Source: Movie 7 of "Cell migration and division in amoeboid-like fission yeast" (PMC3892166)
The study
The authors weaken the cell wall of Schizosaccharomyces pombe and ask how this affects shape and division. Cells lacking pck2, a protein kinase C homologue needed for wall synthesis, have their wall digested and then recover with only a weak or partial wall (RP-pck2Δ cells), kept in sorbitol for osmotic support.

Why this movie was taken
It follows the division machinery in a RP-pck2Δ cell described as non-protruding. Green is GFP-atb2 (tubulin: microtubules and mitotic spindle). Red is taken to be myosin light chain Rlc1, marking the actomyosin ring; the caption says Rlc1-GFP, but the strain list gives Rlc1-TOMATO. Single panel, maximum z projections. The caption states 10 min intervals over 70 min, which does not match the file's 26 frames, so timing is uncertain. No printed clock or scale bar.

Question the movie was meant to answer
How do the myosin and tubulin signals change in shape and position over time in a cell with a defective wall, and does the cell divide?

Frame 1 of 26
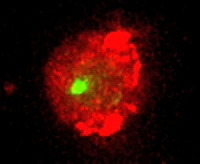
This fission yeast cell has entered mitosis, or is about to, while its myosin is already unevenly gathered at the cortex. Normally a rigid wall keeps *S. pombe* a rod. Interphase microtubules run along its length and hold the nucleus at the middle, where Mid1 leaving the nucleus marks the cortex. Myosin-containing nodes assemble there and condense into an actomyosin ring, which constricts once the spindle has separated the chromosomes, guiding septum synthesis and in turn needing the growing septum to anchor it and drive it inward.

Without Pck2 and with its wall digested, this cell has rounded up, losing the long axis that normally sets the division plane. The movie tests whether spindle and ring can still be coordinated here.

GFP-tubulin is concentrated in one compact, off-centre body with no long cytoplasmic bundles, which suggests a short early spindle, perhaps viewed nearly end-on; a clump of tubulin is also possible. Rlc1 forms two heavy cortical masses, joined by a patchy arc along the side away from the tubulin, over a diffuse cytoplasmic pool. They could be the edges of a tilted ring flattened by projection, or separate myosin aggregates. One frame cannot decide, and I see no furrow.

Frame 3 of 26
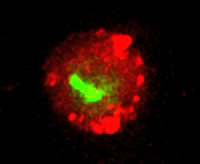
The compact tubulin body has opened into a thick, slightly bent bar nearly two-fifths of the cell's width, so a mitotic spindle now looks much likelier than a tubulin clump. It stays compact through the first step and lengthens only in the second. In *S. pombe*, kinesin-5 (Cut7) slides antiparallel microtubules to push the spindle poles apart inside an intact nucleus, and that is probably happening here. A spindle first seen end-on that tilted into view would also look longer. The tubulin haze around it fills a rounded area about two-fifths of the cell's width, probably tubulin inside the nucleus.

Meanwhile the Rlc1 arc breaks into separate cortical spots strung between the two large masses, which persist. The masses still sit almost a full cell diameter apart, so they probably mark where a broad myosin band running round the widest part of the cell is seen edge-on, with the spots as nodes or clusters not yet joined. Unconnected aggregates remain possible. The spindle lies to one side of the line joining the masses, rather than straddling it as it would a centred ring. The cell remains round, with no furrow.

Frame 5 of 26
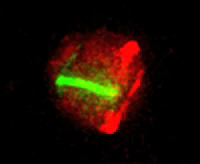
The spindle has probably entered anaphase B. It lengthens only slightly in the first step, then in the second grows to roughly two-thirds of the cell's width and becomes thinner. In *S. pombe*, kinesin-6 (Klp9), with a smaller contribution from Cut7, slides the midzone microtubules apart while these grow (PMC8205488). A faint filament now leaves the pole nearest the cortex, probably an astral microtubule, which typically appears in anaphase. Together with the thinning, this makes tilt alone an unlikely explanation for the lengthening.

Rlc1 is also reorganising. The separate cortical spots largely disappear by the first step, and by the second a narrow strand runs from one mass along the neighbouring cortex, while the other mass sends a tail inward. Myosin is probably coalescing into a tilted or incomplete ring, though a gap remains. The array is also shifting outward, from about a third to nearly half a cell radius from the cell's centre, so the forming ring may not be held at the equator. In projection it now lies beyond one spindle pole rather than across the midzone, so constriction there might not separate the two chromosome sets. There is no clear furrow yet.

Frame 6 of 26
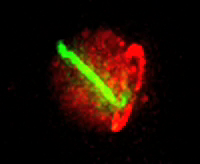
Anaphase B continues, and the spindle now spans nearly the whole cell, about a third longer than before and swung by roughly 30–35°, mostly because its far pole has moved along the cortex. In a rod-shaped cell, the long axis and side walls keep an elongating spindle aligned; in this rounded cell it can probably pivot once its poles meet the cortex. Its tip at the far pole bends slightly, and the end beside the myosin curls into a hook. This could be the spindle buckling as midzone sliding drives it against the cortex, or curved astral microtubules at that pole.

Rlc1 now looks more like a tilted ring: each mass has resolved into a hairpin, and thin cortical strands extend from them toward each other, leaving a gap near the hooked spindle end. Its two ends have come slightly closer as the whole array moves out to about half a cell radius from the centre. That is what a ring would do if it slid from the equator onto a narrower part of a round cell while still assembling. The array remains around one pole rather than the midzone, and no furrow is visible.

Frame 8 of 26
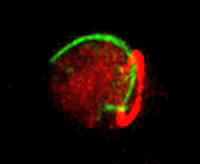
The spindle is still in late anaphase B, but this round cell has run out of straight space for it. Its bar first bows, then becomes a thin arc following the cortex, as expected if midzone sliding keeps pushing while the cell edge confines the poles. This supports the earlier buckling idea. The arc is brightest near its middle, probably the antiparallel midzone, and the haze around it fades, as expected when the nucleus is pulled out and divides.

A thinner tubulin filament now runs along the inside of the myosin band to a short bar beside the other mass. By the second step no break separates it from the arc, so it is probably the spindle's own continuation, making the whole path about one and a half cell diameters. Astral or early post-anaphase microtubules starting at the pole could look alike.

Rlc1 bridges the gap, first with a spot and then with a continuous band. The masses are about 15% closer while the band moves from about one half to two-thirds of a cell radius from the centre. A ring lying on a sphere would shrink by about that much just by sliding that far, so sliding explains the change without constriction. In other wall-less *S. pombe* cells, rings form at the equator, then slide and disassemble (PMC5863765). The band lies off to one side of the probable midzone, with no clear furrow.

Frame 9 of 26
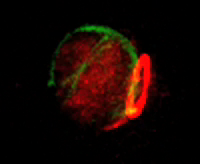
Rlc1 has now closed into what looks like a complete ring: both long sides and both ends are resolved around a narrow dark centre, so the masses were the edges of a tilted ring, and a defective wall has not prevented assembly. The ring's long dimension is about 15% shorter and the ring sits further out, about 70% of the way from the cell's centre to its edge. Tilt does not shorten the long axis of a circular ring, so the ring itself is smaller. Sliding accounts for most of its shrinkage from nearly the full cell diameter, but this last drop slightly exceeds what sliding predicts, so some constriction may contribute. A thin myosin tail trails along the cortex from one end, probably poorly anchored or shed material; contracting rings in wall-less fission yeasts can expel such bundles (PMC5077295). There is no clear furrow.

The spindle keeps elongating around the cortex, its visible arc roughly a third longer, with a thin, dim section leading to the distant pole. That suits continued midzone sliding with fewer overlapping microtubules, though an astral microtubule or bleaching may add to it. Fainter filaments now cross the cytoplasm, probably astral or early post-anaphase microtubules. The short tubulin bar has shrunk to a spot overlapping the ring, and tubulin still lies along the ring's inner side, so whether the spindle passes through the ring is unresolved.

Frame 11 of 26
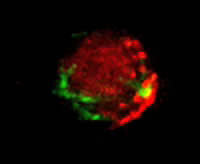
The cell is leaving mitosis, and its myosin ring, now far off the equator, is coming apart without having divided it. The spindle breaks up in the first step into a short, dim cortical segment on one side of a gap and a longer piece on the other, which runs along the inner side of the myosin to a bright focus at the cell edge. The gap lies near the arc's former brightest part, so disassembly may begin around the midzone. In the second step only a trace of the short segment remains and the long piece is gone. A small tubulin cluster opposite the myosin grows into thick bundles, probably a returning cytoplasmic array. A bright tubulin focus now sits against the myosin, with a faint filament leaving it. In normal cells the ring recruits microtubule nucleators and organises a post-anaphase array, so this may be a collapsed version; a spindle-pole remnant is also possible.

The ring opens in the first step: its inner side breaks into Rlc1 spots, while its outer side survives as a band hugging the cortex, which then spreads along it. Tilt alone would not fragment it. Without a septum to hold it, the ring has probably slid toward one end of the round cell, where it has no equator left to cut; tension may also have torn it or pulled it from its anchors. No furrow is visible.

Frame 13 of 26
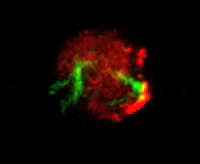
The cell is rebuilding its microtubules on leaving mitosis, while myosin gathers at one side without dividing it. Tubulin filaments fan inward from the Rlc1 band in the first step. By the second, a bright focus beside the band sends out two arms around a rounded area, perhaps a daughter nucleus. Filaments leaving more than one point along the myosin favour a lopsided post-anaphase array over a spindle-pole remnant, because in normal cells the ring recruits, through Mto1, the nucleating centres that grow these microtubules (PMC10047812). The opposite tubulin bundles rearrange into a branched bar, so both sides now have cytoplasmic microtubules.

Ring disassembly is not one-way: a thin Rlc1 strand briefly reconnects the upper cluster to the main band, whose other end splits into two parallel strands, perhaps the two sides of a flattened ring; then the connection breaks. The main band ends about a third shorter and stays thick. Active myosin drawing in on a poorly anchored cortex, loss of material or tilt could each do this. The diffuse Rlc1 recedes near the branched bundles, but I see no furrow at the myosin.

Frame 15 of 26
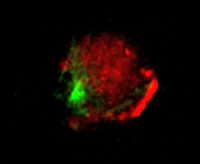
The cell is still remodelling its interphase-like microtubules, and its myosin is re-gathering instead of dispersing. On the side opposite the myosin, the branched tubulin bar first gives way to a long, nearly straight bundle across much of the cell. That bundle then disappears, leaving a bright cortical wedge and a faint haze. Rapid growth and catastrophe could explain this, as could a bundle tilting towards end-on. Meanwhile, the tubulin focus beside the myosin shrinks and almost vanishes, leaving only a faint filament, so nucleation at the myosin has weakened, at least for now.

The Rlc1 band splits into clumps, then reforms as a thick, straight bar about a fifth longer than two steps before, while the upper cluster draws close to it. Myosin here is therefore rearranging along the cortex rather than contracting steadily. The bar's straightness suggests taut actomyosin flattening a soft cortex, or a small ring near the end of the cell seen edge-on. The cytoplasmic Rlc1 has a shallow concave edge near the upper cluster, which could be an indentation or an excluded vacuole; without a membrane marker, I cannot call it a furrow.

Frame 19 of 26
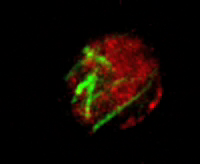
The cell is returning to interphase without having divided: its myosin band disperses while long cytoplasmic microtubules rebuild. The Rlc1 bar first breaks into segments, then shrinks to a short strip and finally to a thin, dim cortical remnant with a patch beside it. Diffuse Rlc1 keeps its brightness, so bleaching alone is unlikely, and myosin is probably leaving the cortex for the cytoplasm. In normal cells ring myosin is released after the ring has closed; here it goes without visible cleavage.

Short tubulin bundles brighten again against the band for two steps and fade as the band shrinks, which supports ring-linked nucleation. Several thick bundles lie on the opposite side, and by the end one long bundle spans most of the cell, bending at its far end near the cortex. Although some cross, most run along one shared diagonal, so bundling or sliding may give the array a common direction even in a round cell. The Rlc1 outline shows a notch at the band's lower end for two steps, but it is gone by the last, so it is not an advancing furrow. A zone poor in Rlc1 beside the remnant could be a vacuole or nucleus.

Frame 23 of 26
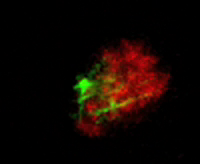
The cell has finished dismantling its division apparatus and stays a single undivided body, while its interphase-like microtubules keep remodelling. The last cortical Rlc1 thins, fades to a dim patch and is then undetectable, whereas diffuse Rlc1 persists, so myosin has probably returned to the cytoplasm. If both chromosome sets separated, the cell is now probably binucleate, but nuclei are unmarked.

Tubulin first forms a thick bundle reaching inward from the cortex, then two bundles converging at one cortical site, then several nearly parallel ones. Most then shorten or dim, leaving a bright cortical focus and one long bundle, perhaps through catastrophe and regrowth, or bundles tilting end-on.

The body outlined by Rlc1 and tubulin changes from nearly round to oval, about 1.4 times as long as wide, mostly by losing width on the side where the myosin remnant lay. The parallel bundles run within about 10° of its long axis. They already ran roughly that way while the outline was round, so they need not be following the new shape. A soft wall could be yielding, but the cell could also have rolled, or an Rlc1-poor region could have dropped out of the outline. No ring accompanies this to suggest cleavage.

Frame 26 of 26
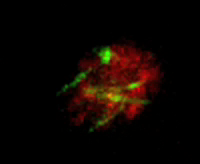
The cell ends the movie in an interphase-like state, undivided as far as these markers show, with its microtubules still turning over. The long bundle and most of the cortical focus disappear in the first step. A thick bundle then lines one edge, and short pieces appear in the half that had held little tubulin. By the last step the edge bundle is mostly gone, several bundles cross the middle, and a bright focus lies elsewhere at the cortex. Repeated catastrophe and regrowth from scattered sites probably explain this, although bundles tilting end-on could make some foci.

Rlc1 stays diffuse, without a new ring or furrow, so myosin has not begun another division attempt. The oval outline persists, most drawn out at the second step and somewhat rounder at the last, so it is not a flicker. Some tubulin filaments extend beyond the Rlc1 signal, which therefore does not mark the whole cell, and a change of cell shape remains a guess.

Overall, the spindle elongated and a ring assembled, but the ring slid away from the middle of the cell and broke up at one side without visible cleavage, probably because the weak wall could not anchor or guide it.

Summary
In fission yeast, a spindle separates chromosomes inside the nucleus while an actomyosin ring, anchored to the cortex and guided by septum synthesis, divides the cell. In this rounded, wall-defective cell the ring assembled but slid off the middle and never cut. Timing is uncertain, so I give frames; if 70 min spans the file, each step is about 2.8 min. A compact spindle (frame 1) opened into a bar by frame 3, elongated in probable anaphase B (frames 5–6), and bent along the cortex as it ran out of straight space (frames 8–9). Rlc1 masses nearly a full cell diameter apart (frames 1–3) joined into an apparently closed, tilted ring (frame 9), while the array moved from about a third to 70% of a cell radius from the centre and shrank. By frame 11 the spindle had largely disassembled and the ring had fragmented on its inner side. Microtubules reappeared beside the myosin and on the opposite side. Rlc1 re-gathered into a straight cortical bar (frame 15), dispersed by frames 19–23, and only diffuse Rlc1 remained at frame 26. Interphase-like microtubules kept remodelling, and the marked body became oval from about frame 20.

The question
Largely answered for the signals. Tubulin goes from short spindle to long, bent spindle to cytoplasmic bundles (frames 1, 6, 8–11, 26). Myosin goes from cortical masses near the equator to a ring that slides to one side (frames 3–9), then to fragments, a cortical bar and diffuse signal (frames 11, 15, 19–26). No lasting furrow or second cell body appears, so the cell probably did not divide. That is less certain because neither membrane, septum nor nuclei are marked, projections hide depth, and Rlc1 does not outline the whole cell. A weak wall failing to anchor or guide the ring fits, but one cell without a control cannot show that cause.

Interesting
First, the ring's shrinkage up to frame 8 matches what sliding on a sphere predicts, from about 100% to 75% of the cell's diameter, so it need not mean constriction; the further drop at frame 9 may include some. Fairly sure of the sliding; drift of the whole array with the cortex or cell rolling could contribute. Rings in other *S. pombe* spheroplasts also slide and disassemble (PMC5863765), and rings slide when membrane anchoring is weakened inside an intact wall (PMC4489101). Add membrane and septum-synthase (Bgs) markers in 3D, and test whether extra anchoring stops the sliding. The later straight bar (frame 15) could be taut myosin or a small ring seen edge-on; a laser cut would tell.

Second, the spindle swings and then curves along the cortex (frames 5–9), its traced path reaching about one and a half cell diameters. Midzone sliding may continue after the poles meet the cell edge, buckling it. Fairly sure of the bending, less of where the spindle ends and astral microtubules begin. Mark spindle poles and nuclear envelope in 3D, and reduce Klp9.

Third, tubulin foci and filaments appear beside the myosin (frames 11–17), dip at frame 15, and fade as the band shrinks. Fragmented ring material may still recruit microtubule nucleators, giving a one-sided post-anaphase array. Moderately sure; a spindle-pole remnant could contribute early. Image γ-tubulin and Mto1 with Rlc1, and test a mutant lacking ring-linked nucleation.

